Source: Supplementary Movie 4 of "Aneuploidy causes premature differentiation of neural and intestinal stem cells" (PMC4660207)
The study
The authors use Drosophila mutants to ask what an abnormal chromosome number does to stem cells and tissues, mainly in the larval brain. One mutant, SakOE,mad2, overexpresses the centriole kinase Sak (the fly Plk4), which is known to produce extra centrosomes, and lacks the spindle assembly checkpoint protein Mad2.

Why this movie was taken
It is part of the basic description of mitosis in this mutant. It shows a neuroblast (neural stem cell) in the central brain of a dissected third-instar larval brain, filmed live by spinning disc confocal microscopy. Histone 2B-RFP (red) marks chromosomes; alpha-tubulin-GFP (green) marks microtubules and the mitotic spindle. The large upper panel is the merge; the two lower panels show histone-RFP (left) and tubulin-GFP (right) in grey. For movies of this kind, z-stacks at 1 µm steps were taken every 30 or 60 s; which applies here is not stated. A clock, apparently min:s, is printed in the last frame (21:30) but not the first. No scale bar is visible.

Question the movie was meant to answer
How do the spindle and the chromosomes behave when a neuroblast of this genotype goes through mitosis?

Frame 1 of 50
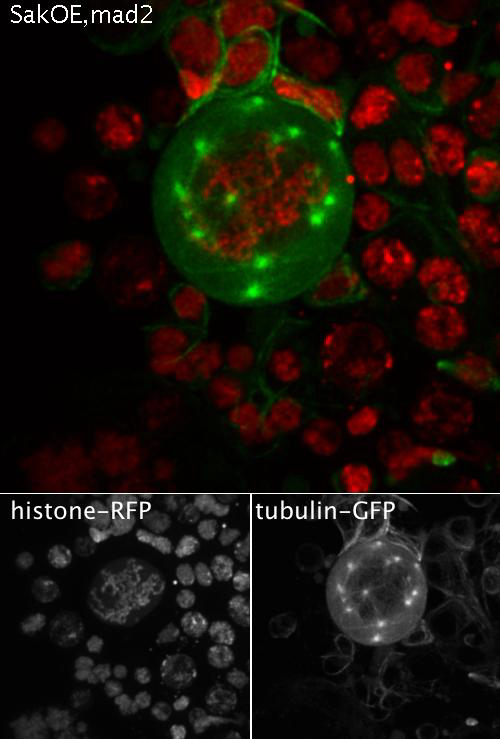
This large round cell is a neuroblast in late prophase, about to build a spindle with far too many organizing centres. A neuroblast normally enters mitosis with two centrosomes, which set the poles of a bipolar spindle. It then divides asymmetrically, renewing itself and budding off a small ganglion mother cell. Here, Sak overexpression drives extra centriole duplication, and the loss of Mad2 removes the checkpoint that delays anaphase until kinetochores are properly attached. The experiment therefore asks whether the cell can gather its surplus centrosomes into two poles, and segregate its chromosomes accurately, without that extra time.

Roughly ten or more tubulin-GFP foci, probably centrosomes nucleating small asters, are scattered around the nucleus, with one overlying it; some could be fragments lacking centrioles. The authors' wild-type neuroblast shows just two such foci at this stage. Histone-RFP shows the chromatin condensed into tangled threads, whereas most of the smaller surrounding cells have compact interphase nuclei. Soluble tubulin is still dimmer over the nuclear region than in the cytoplasm, so the nuclear envelope is probably still largely a barrier and no spindle has formed. The threads look more plentiful than a diploid set of eight chromosomes would give, so the cell may already be polyploid from earlier failed divisions, but one frame cannot establish this, and size is no guide because neuroblasts are normally much larger than their neighbours.

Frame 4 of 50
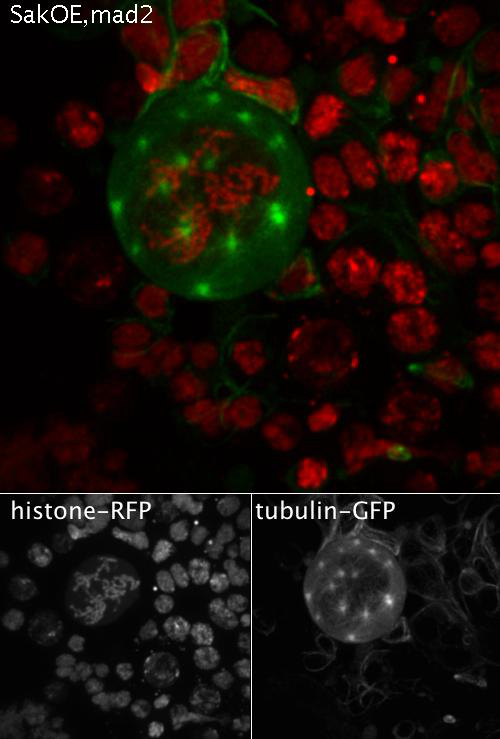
The neuroblast is still in prophase, compacting its chromosomes while its surplus asters shift around the nucleus. The histone-RFP threads have become thicker and more distinct and now lie in clumps separated by clear gaps, as expected when condensin activity shortens and resolves chromosomes. Their number still fits a polyploid cell.

A faint histone-RFP haze still fills a rounded area wider than the chromosomes, and tubulin-GFP remains partly excluded there, so the nuclear envelope is probably still confining its contents, at least in part. No spindle is visible.

Several asters now overlie the chromatin instead of ringing it. They may have moved across the nuclear surface, or a change in focal plane may have brought them into view. More convincingly, two neighbouring asters at the nuclear edge draw together until they almost touch. This could be the start of centrosome clustering, probably through minus-end motors such as dynein or Ncd, but most other foci stay well separated, so two poles are far from assembled.

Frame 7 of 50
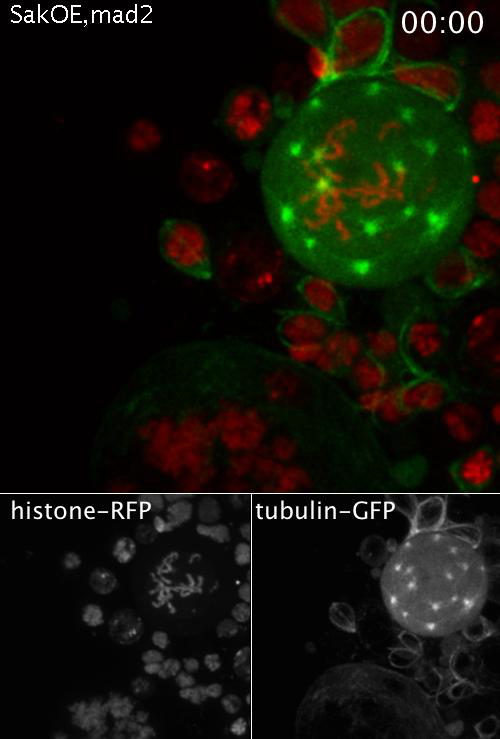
The neuroblast's nuclear envelope has now become permeable, so it is entering prometaphase and its microtubules can reach the chromosomes. In the frame just before, soluble tubulin-GFP over the nucleus was still only about half the cytoplasmic level; now it is almost equal, and the faint histone-RFP haze that marked a rounded nucleus has gone. The envelope therefore opened between these two frames. The clock starts here at 00:00, so the authors probably used envelope breakdown as time zero. Faint arcs around the chromosomes may be leftover membrane, since fly neuroblasts keep much of an envelope-derived matrix around the spindle in a semi-closed mitosis (PMC9485224).

The chromosomes are now thicker, separate rods. Fewer are visible, but the field and probably the focal plane shifted, so this does not indicate loss. Several converge on one aster lying among them, perhaps an early capture by its microtubules.

More than a dozen asters remain dispersed. The close pair at the nuclear edge may have coalesced into one bright focus, but clustering is still local and there is no bipolar spindle.

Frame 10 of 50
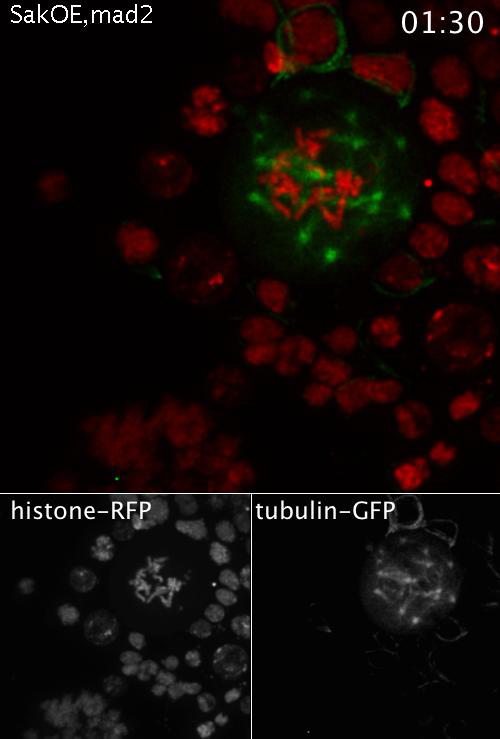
The surplus asters are now building spindle fibres, so prometaphase has turned into assembly of a multipolar array. Within 90 s of envelope breakdown, the round tubulin-GFP foci flanking the chromosomes become elongated, sending microtubule bundles inward. The clearest runs from the foci on one side straight to a chromosome clump, and an aster on the opposite side also points inward. These bundles are probably early kinetochore fibres mixed with microtubules captured between asters, though kinetochores are not labelled.

The chromosomes have shifted into thicker clumps around foci lying among them. Some arms bend into V shapes, consistent with pulling or pushing by microtubules from several directions. There is no metaphase plate.

The bright focus I thought might be a coalesced pair resolved into separate foci 30 s later, so stable clustering there is doubtful. Many asters persist, and no two poles dominate. Tubulin-GFP dims in neighbouring cells too, so this is not tubulin being used up by the spindle.

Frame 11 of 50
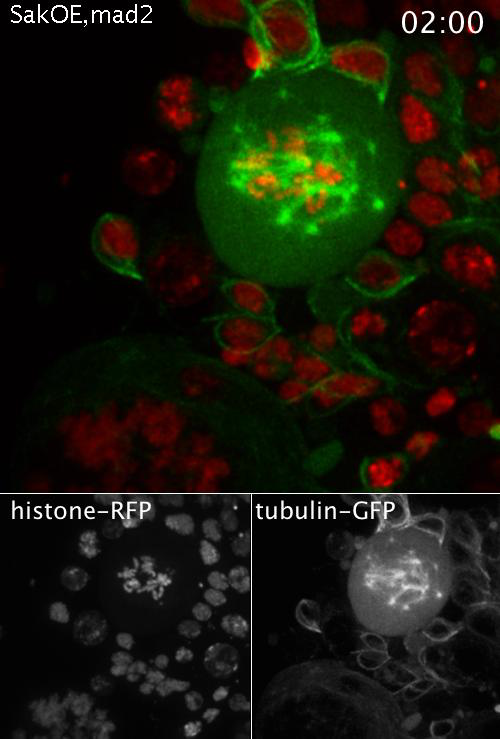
The neuroblast is drawing its multipolar array inward, as microtubule bundles increasingly link the surplus asters to the chromosomes and to each other. In 30 s, two foci on one flank have roughly halved their separation and now form one broad, fibre-rich end, while two on the cell's lower side have moved toward the chromosomes. On the opposite flank, a curved bundle joins several foci. Minus-end motors such as Ncd or dynein probably pull these poles together, although a focal change may contribute. At least two outlying asters have barely moved.

The chromosomes occupy a slightly smaller area, and some arms fold into loops, but there is still no metaphase plate. Tubulin-GFP brightens in every cell, so its overall rise reflects imaging, not sudden polymerization.

That brightness also outlines a second enormous cell nearby, containing a large mass of chromatin clumps. This suggests that polyploid cells are present in this brain, though neither cell's ploidy is measured.

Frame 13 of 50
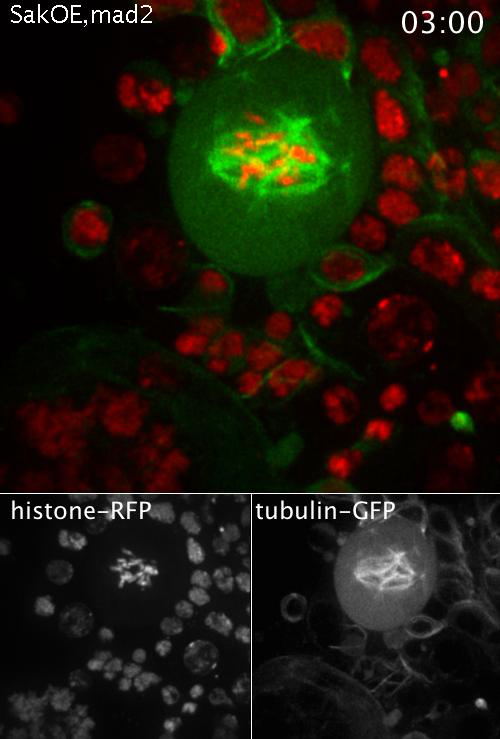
The neuroblast has joined most of its separate asters and fibres into one connected but still multipolar spindle, within a minute. The dispersed tubulin-GFP foci have given way to a lattice of thick bundles. It narrows to a broad end on one flank, while the opposite side keeps at least two corners, and a further focus on the lower edge still sends short fibres into the cytoplasm. A curved bundle runs from that focus to the opposite side, so poles are being cross-linked as well as tied to chromosomes, probably by Ncd and similar motors. The overall shape is becoming elongated, a first hint of a dominant axis.

Two outlying asters beyond the broken side behave differently. The brighter one dims but can be followed toward the spindle over both frames, ending beside one corner with a faint fibre linking them, as expected for capture by spindle microtubules. The other stays well outside and becomes faint, perhaps partly through a focal change.

Chromosomes now lie mostly inside the lattice, packed between its bundles, but they point in different directions without forming a plate, and one remains at the upper edge. Sister chromatids have not visibly separated.

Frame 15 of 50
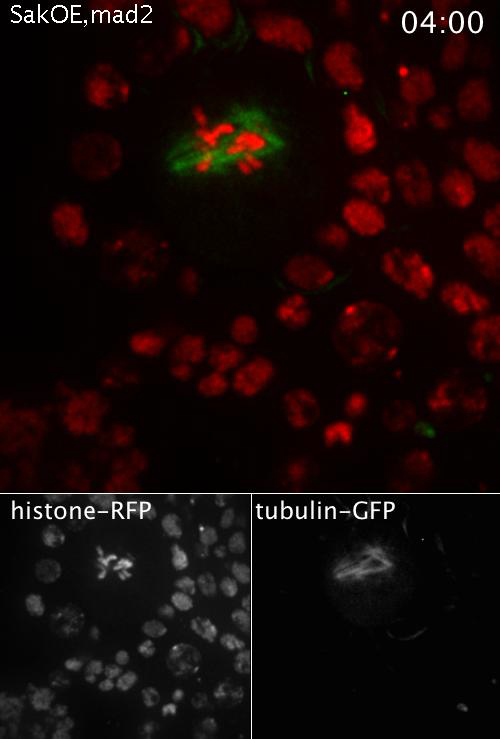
The neuroblast is focusing its multipolar lattice toward a bipolar shape, but only one end has come close to a single pole. Over this minute, bundles on one flank converge into a narrow tip. The opposite end still splits into two corners, giving a roughly triangular spindle. Minus-end motors are probably zipping the fibres together, with one side ahead of the other. A small aster just beyond the broad end is no longer separate after 30 s, so it may have been drawn in, while another farther out remains at that point.

The chromosomes have begun to congress: they occupy less of the spindle's length, leaving fibres near the focused pole largely bare. They still form two uneven clumps with arms projecting on both sides, not a plate, and there is no sign of anaphase.

Tubulin-GFP drops abruptly in every cell at 04:00, an imaging change, so the faded lower bundle and unseen outlying aster cannot be read as disassembly.

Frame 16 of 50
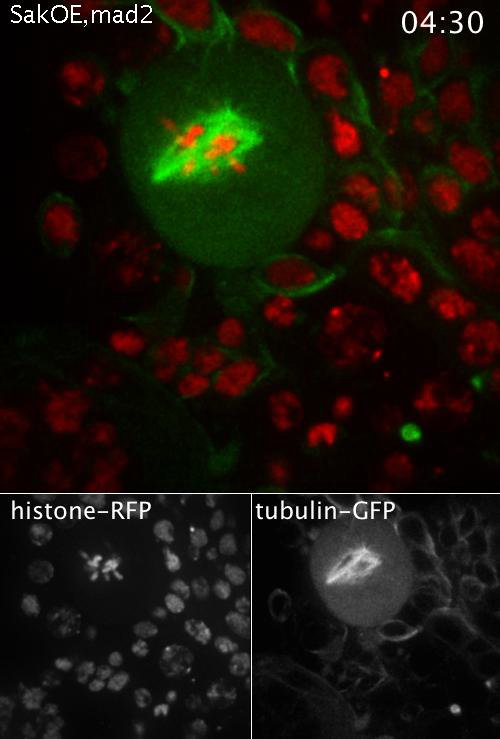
The neuroblast continues to gather its surplus poles into one spindle that is nearly bipolar but still lopsided. Tubulin-GFP recovers in every cell, so the brighter spindle is an imaging effect, but it lets the faint regions be judged again. No separate aster stands out in the surrounding cytoplasm, and the lower bundle is not visible as a distinct strand, so most outlying poles in view were probably incorporated, though some may lie outside this focal plane. Bundles meet at one sharp tip on the focused side, while the opposite end still has two corners.

Relative to neighbouring nuclei, the spindle and chromosomes turn together by roughly ten degrees, as expected if they are mechanically linked. Uneven cortical pulling on astral microtubules could cause this, but a small tilt in depth is also possible.

The chromosomes remain in a broad, uneven band across the spindle, with arms projecting from both sides. There is no tight plate and no sister separation.

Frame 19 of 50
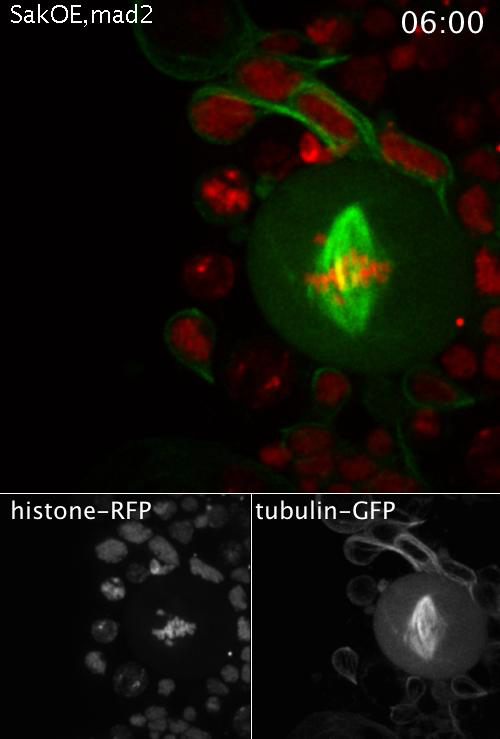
The neuroblast has pulled its multipolar array into an essentially bipolar, spindle-shaped structure, showing that many initial asters need not leave it multipolar. The end that was still broad and split now tapers toward a single tip opposite the already focused pole. It was broad 30 s earlier, and the focal plane shifts in this last step, so the apparent speed of closure is uncertain, and a cluster of centrosomes may lie within each pole.

The spindle has also rotated by roughly 60 degrees in 90 s relative to neighbouring cells, with its chromosomes turning along with it, by nearly as much. This steady, continued turn makes true rotation more convincing than the small tilt I allowed for. Cortical dynein pulling on astral microtubules is a likely cause, perhaps aligning the spindle with cell polarity, which is not marked here.

The chromosomes now form a ragged, metaphase-like band across the middle, but one lies apart toward the newly focused pole, and a smaller piece juts out on the opposite side. Without Mad2, such chromosomes would not be expected to delay anaphase effectively. No sister separation is visible yet.

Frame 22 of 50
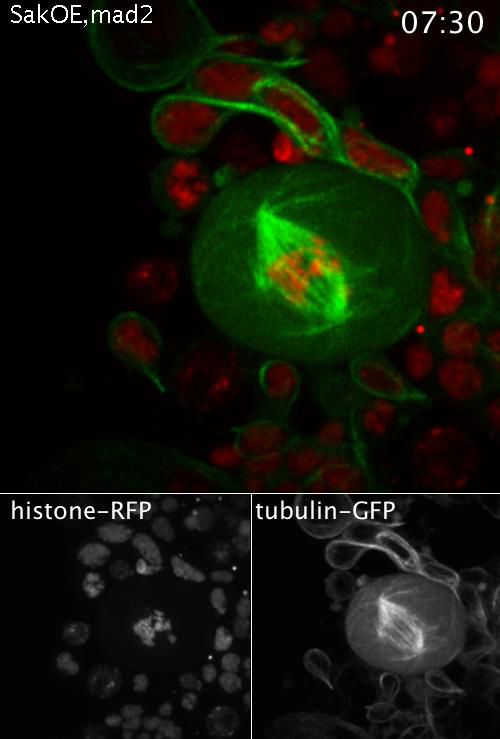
The neuroblast first tightens its chromosomes into a metaphase-like plate and may then be starting anaphase. At 06:30 one small chromatin piece lies off the band on each side. By 07:00 the one toward the newly focused pole has joined the band, so late congression still works, but the other has moved out toward the opposite pole. At 07:30 the band abruptly loosens, spreading along the spindle with gaps between chromosome groups. This would fit cohesin cleavage and the first separation of sisters. However, two clear sets are not resolved, and a tilted plate or a focal change could look similar. If anaphase has begun, it began with that chromosome still off the plate, as loss of Mad2 would permit.

Long astral microtubules become prominent from 07:00 and reach far into the cytoplasm from both ends, consistent with falling Cdk1 activity, although the focal plane may contribute. Meanwhile, the spindle turns roughly another 35 degrees relative to its neighbours, with slowing steps, perhaps as cortical pulling settles its orientation.

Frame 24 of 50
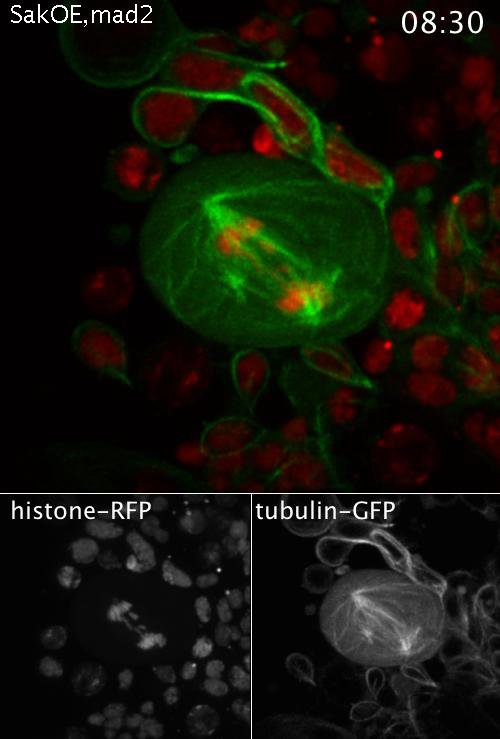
The neuroblast is now clearly in anaphase, which supports 07:30 as its likely onset. By 08:00 the histone-RFP band has split into two groups, and by 08:30 these are compact masses near opposite poles. Chromosomes approach the poles while the poles move apart by roughly a fifth, so kinetochore-fibre shortening and spindle elongation probably overlap. The bulk division is bipolar despite the many starting asters.

Segregation is not clean. Thin chromatin threads and small pieces still span much of the gap between the masses at 08:30. These could be lagging chromatids, for example attached to both poles, or long trailing arms that will still catch up. The chromosome that sat off the plate near one pole is no longer separate by 08:00 and has probably merged with that pole's mass; if it was attached only to that pole, both of its sisters may have gone there, but this cannot be counted.

The fibres between the masses thin, while astral microtubules sweep along the cortex. One tubulin-GFP focus, which formed a side corner of the spindle at 07:30, is left beside it as a small aster with no obvious chromatin, and a short spur projects near the opposite pole. Clustering was therefore less complete than my frame 19 note suggested.

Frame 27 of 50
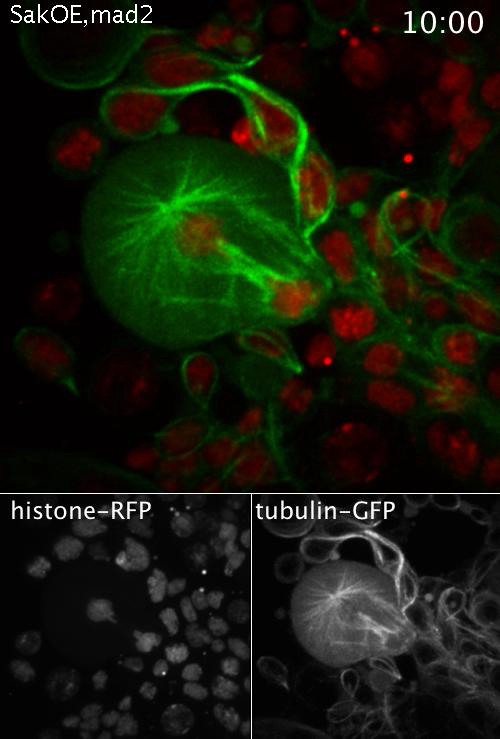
The neuroblast moves through late anaphase into early cytokinesis, and despite its extra centrosomes it is dividing asymmetrically. Until 09:00 the cell is still oval. From 09:30 the cortex narrows around one chromatin mass, leaving a small bud on a much larger remainder, probably the future ganglion mother cell and neuroblast. Meanwhile the aster in the large end grows into a broad radial array while its counterpart in the bud fades, an asymmetry typical of fly neuroblasts. Together, these suggest that cortical polarity still works, although no polarity marker is shown.

The masses move apart by about another quarter, and the microtubules between them bundle into a thick central spindle, which probably helps position the furrow. The chromatin pieces between them have mostly rejoined the masses, leaving a short tail on the larger cell's side, so they were more likely trailing arms or late chromatids than lost chromosomes. That mass also becomes rounder and more diffuse, perhaps beginning to decondense.

The leftover side aster breaks into thin microtubule bundles without visible chromatin, and shows no sign of forming a third pole.

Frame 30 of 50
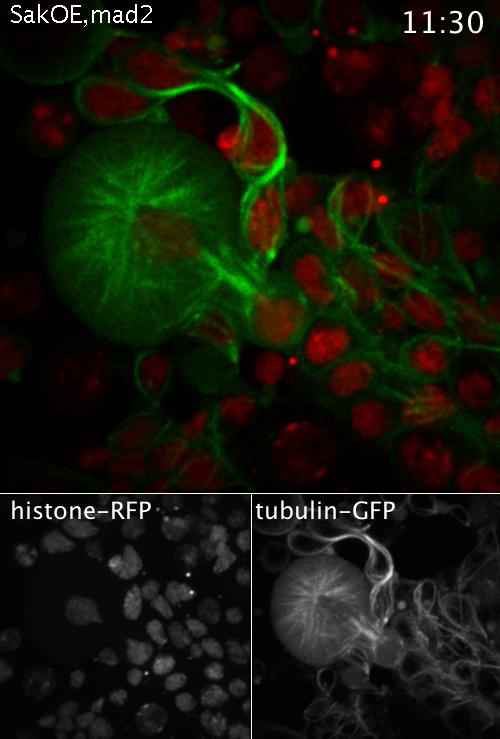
The neuroblast passes through telophase as cytokinesis pinches off its small daughter and both daughters begin rebuilding nuclei. The furrow deepens until the bud is a nearly round cell joined to the large one by a narrow neck. The separate microtubule bundles between the chromatin masses converge there into one short, dense bundle, as expected when a contracting ring compacts the central spindle. Closure cannot be confirmed.

Both chromatin masses become larger, smoother and dimmer for histone-RFP, consistent with decondensation. The one in the large cell expands more, as in normal fly neuroblasts, where the self-renewing cell rebuilds the bigger nucleus. It keeps a pointed tip toward the neck, so the trailing chromatin is probably being included in that nucleus; no separate fragment is visible, though a fine bridge could be missed.

The large cell's aster loses its sharp centre but still radiates widely, while the leftover side bundles fade. Despite its surplus centrosomes, the cell is making two very unequal daughters, each with one visible main nucleus.

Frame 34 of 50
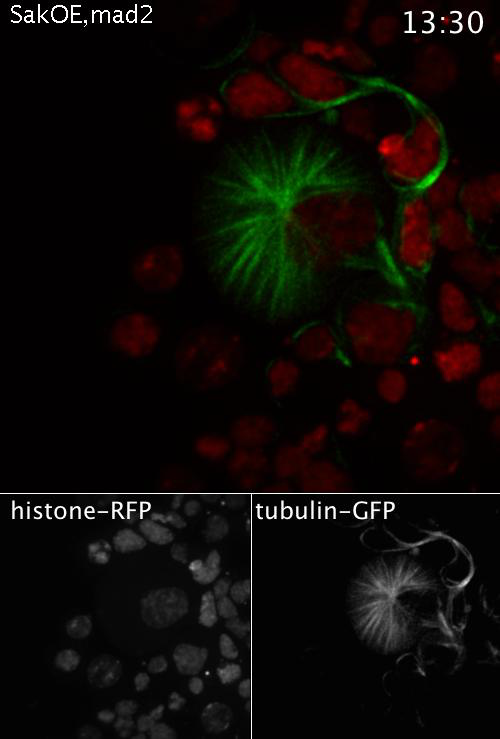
Both daughters are leaving mitosis, swelling their nuclei while the large one keeps a strong interphase-like microtubule array. The large cell's nucleus widens by roughly a quarter and becomes rounded, losing the pointed tip by about 13:00. This supports inclusion of the trailing chromatin, and no separate micronucleus is visible. Tubulin-GFP becomes clearly reduced over this nucleus by 12:30–13:00, indicating that its envelope is again a barrier, probably swelling as nuclear import resumes. The small daughter's nucleus also enlarges, filling most of that cell, but tubulin exclusion is less evident there through 13:00.

The microtubule bundle at the neck shortens and bends, consistent with a maturing midbody, though abscission cannot be judged.

The large cell's aster converges beside the nucleus, on the side away from the daughter. Fly neuroblasts normally keep one active apical centrosome; here, several may be clustered together. Its extra sharpness at 13:30 is partly imaging, since tubulin-GFP background drops in every cell.

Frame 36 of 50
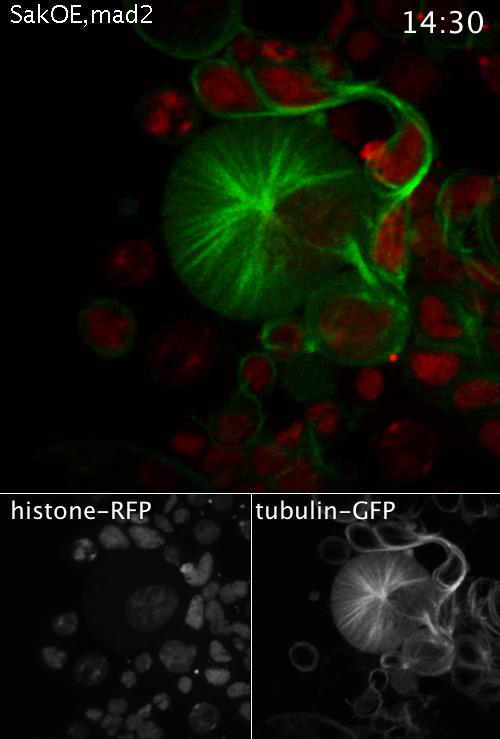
Both daughters settle into an early interphase-like state, with little further change in this minute. Tubulin-GFP recovers in every cell, so the brighter cytoplasm is an imaging effect, but it restores the cell outlines: the neuroblast is fully round and the small daughter is a distinct cell beside it. Tubulin is now visibly reduced over the small daughter's nucleus too, suggesting that its envelope has also become a barrier, which the earlier dim frames could not show well. The large nucleus hardly grows, so its fast swelling has probably slowed, and still no micronucleus is visible.

The neuroblast keeps a single dominant focus against its nucleus, with bundles radiating to the far cortex. Surplus centrosomes, if clustered there, are acting as one organizing centre, though without a centriole marker their number is unknown.

The microtubule bundle between the daughters persists, splaying toward the large nucleus, so the midbody has not been dismantled. Abscission could still be pending.

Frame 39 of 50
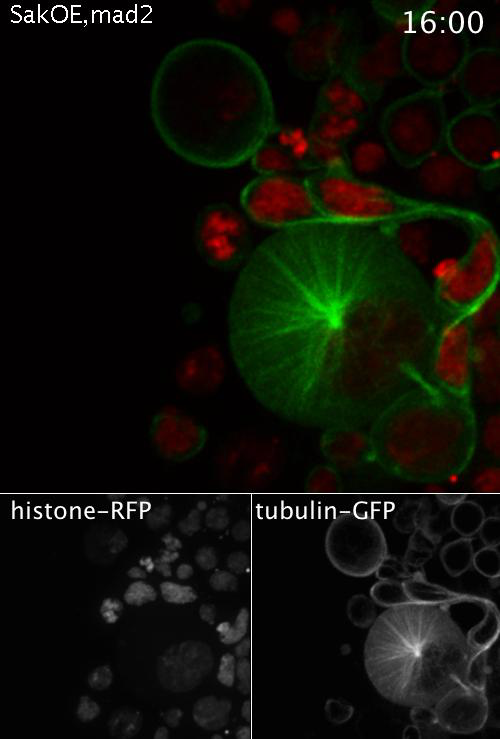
Both daughters continue into interphase, with their nuclei still refilling and the last division microtubules being trimmed away. The neuroblast's nucleus becomes nearly a fifth broader by histone-RFP. It does not become rounder: by 16:00 it is bean-shaped, curving around the centrosomal focus, and tubulin-GFP is reduced over it in patches with a faint brighter strip between them, as expected if the aster indents the nucleus and microtubules cross its surface. The small daughter's nucleus rounds up, with clearer tubulin exclusion. Continued nuclear import would explain the growth of both, so swelling had not finished at 14:30, although the field, and perhaps the focus, moved at 16:00.

The bundle between the daughters loses its splayed end by 15:30 and is a thinner, dimmer rod by 16:00. This fits microtubule disassembly in the midbody, but a remnant persists and abscission cannot be judged.

The neuroblast's focus stays against its nucleus, while its radiating bundles become fewer and finer. The small daughter shows mainly cortical microtubules, with at most a tiny focus at its edge and no obvious aster, so the centrosomal asymmetry continues. The field shift brings into view another sizeable round cell beside the neuroblast, different from the giant cell seen in early prometaphase.

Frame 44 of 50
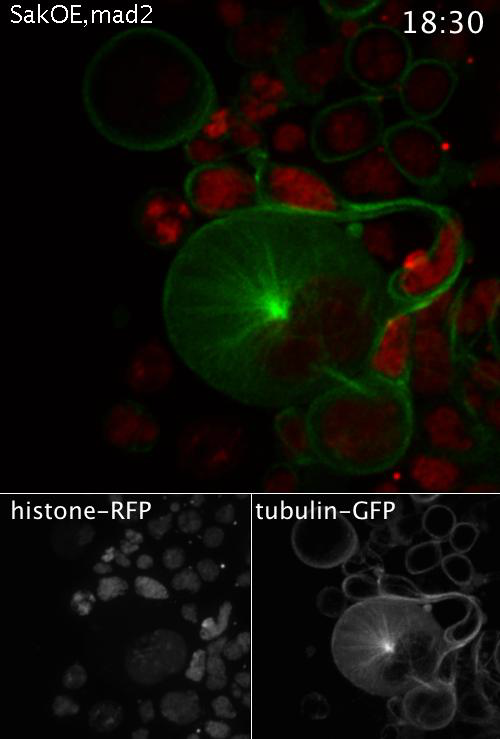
The neuroblast's nucleus keeps expanding in interphase, stretching around the aster that presses into it. From 16:30 the tubulin-poor region has at least two rounded lobes, one beside the centrosomal focus and one beyond it, with faint tubulin-GFP between them. Histone-RFP, however, fills both lobes as one continuous bean-shaped body throughout. This favours one indented nucleus with microtubules over its surface or in a groove, and gives no sign of a separate nucleus or a micronucleus. By 18:30 the nucleus is roughly a fifth longer than at 16:00 but hardly wider, so growth follows the curve around the aster; microtubules pushing on the envelope could cause this, though a focal change may contribute.

The aster stays pressed against the nucleus as one compact centre, but its radiating bundles become fewer and less distinct even after the imaging dip at 17:00. This suggests continuing interphase remodelling while the surplus centrosomes, if present there, stay clustered. The thin microtubule rod between the daughters persists without clear shortening, and the small daughter changes little.

